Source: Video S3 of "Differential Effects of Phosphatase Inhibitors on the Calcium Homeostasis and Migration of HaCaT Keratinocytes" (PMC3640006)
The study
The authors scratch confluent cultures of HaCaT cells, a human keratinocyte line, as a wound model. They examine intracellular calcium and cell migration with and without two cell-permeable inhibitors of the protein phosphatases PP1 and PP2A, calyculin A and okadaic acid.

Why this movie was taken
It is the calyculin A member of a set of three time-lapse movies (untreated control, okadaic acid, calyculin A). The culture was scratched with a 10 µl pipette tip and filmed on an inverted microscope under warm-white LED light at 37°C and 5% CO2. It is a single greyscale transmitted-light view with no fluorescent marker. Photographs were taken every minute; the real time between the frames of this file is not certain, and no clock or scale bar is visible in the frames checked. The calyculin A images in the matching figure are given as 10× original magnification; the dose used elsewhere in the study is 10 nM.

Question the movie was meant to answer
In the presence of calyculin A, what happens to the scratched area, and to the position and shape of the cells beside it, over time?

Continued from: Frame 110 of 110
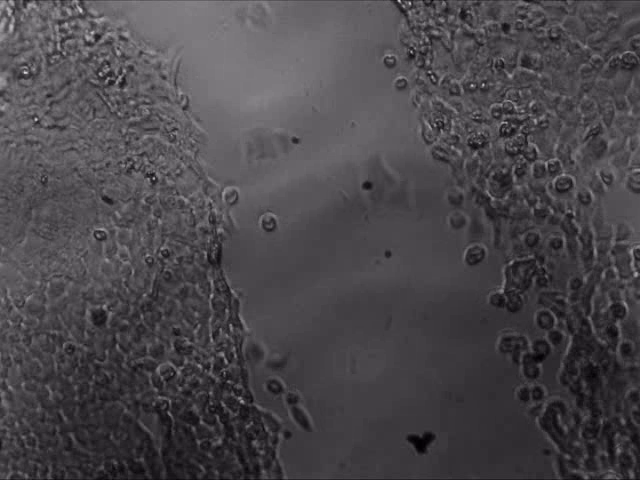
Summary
HaCaT keratinocytes move as a sheet because junctions share the force that actomyosin generates through adhesions to the dish. PP1 and PP2A help keep both turning over; calyculin A blocks them. Real time per frame is uncertain, so I use frame numbers. In frames 1-3 the right-hand sheet retracted, probably as elastic recoil. By frame 12 folded edges were loosening and spreading. From about frame 13 to 35 both sheets advanced as connected layers, carrying their cords and clusters, while isolated cells stayed in place and were overrun; this fits collective migration best, though resettling of loosened sheet could contribute. Most of the right-hand front stalled between about frames 43 and 50, while the left-hand sheet kept moving more slowly until about frame 91. By frame 77 rounded cells had multiplied, including behind the fronts. After frame 91 edge cells separated and advance nearly ceased. By frame 110 right-hand tissue was gathering into compact masses with clearings between them, while the left-hand sheet largely held. Excess myosin phosphorylation with weakened junctions would explain this late phase, but neither was measured. Calyculin A also blunted calcium entry in fibroblasts at sub-nanomolar dose (PMC3496997), so lost calcium signalling is another candidate.

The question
The scratched area first widened, then the visible gap fell from about 87% of the field to 44% at frame 49 and 33% at frame 110, remaining open. The neighbouring cells moved inward mainly as sheets. Later many rounded, some separated, and the right-hand front broke up locally (frames 77-110); flat and elongated cells persisted. The movie answers the descriptive question clearly for this field, apart from real timing and the thin borders, where lamellipodia are not resolved. The companion movies help with what the drug did. In the untreated movie a ridged edge also spread into a thin border within about an hour, so the early loosening needs no drug. That sheet stayed continuous and crossed its field in about 16 hours by its clock, although some rounded cells lay on it. Under okadaic acid the sheets advanced, rounded cells multiplied from about 7 hours, and by about 16 hours the layer had broken into clumps. The late rounding and break-up therefore probably reflect phosphatase inhibition. These are single fields, and without real timing here any slowing cannot be measured.

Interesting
1. Rounding was often reversible. A leader beside the left-hand cord was round at frames 68-71, flat at 74-75 and round again at 76, before it detached. One member of an isolated pair rounded at 77 and flattened by 84, and an enlarged right-hand cell rounded, flattened and rounded between 98 and 103. Poorly timed contractility pulses are a possible cause: losing a myosin phosphatase subunit makes myosin oscillations irregular in fly follicle cells (PMC4759631). I am confident of the shape changes, unsure of the cause. Image myosin light chain and RhoA reporters, adding a ROCK inhibitor.

2. The right-hand sheet fragmented while the left largely held. Differences in scratch damage, density or adhesion could set how well a sheet tolerates the drug. The asymmetry is clear, but from one wound. Compare many wounds, treated and untreated, with traction imaging and E-cadherin, desmoplakin and paxillin staining; cell-free gaps made with removable inserts would avoid scratch damage.

3. One enlarged right-hand cell stayed spherical at frames 76-86, then became lumpy, irregular bodies instead of two matching daughters. Death or failed mitosis is possible, since PP1 and PP2A-B55 drive dephosphorylation at mitotic exit (PMC7529458). Confidence is low; neighbours overlap it. Film histone-labelled cells with a death marker, measuring mitotic duration.

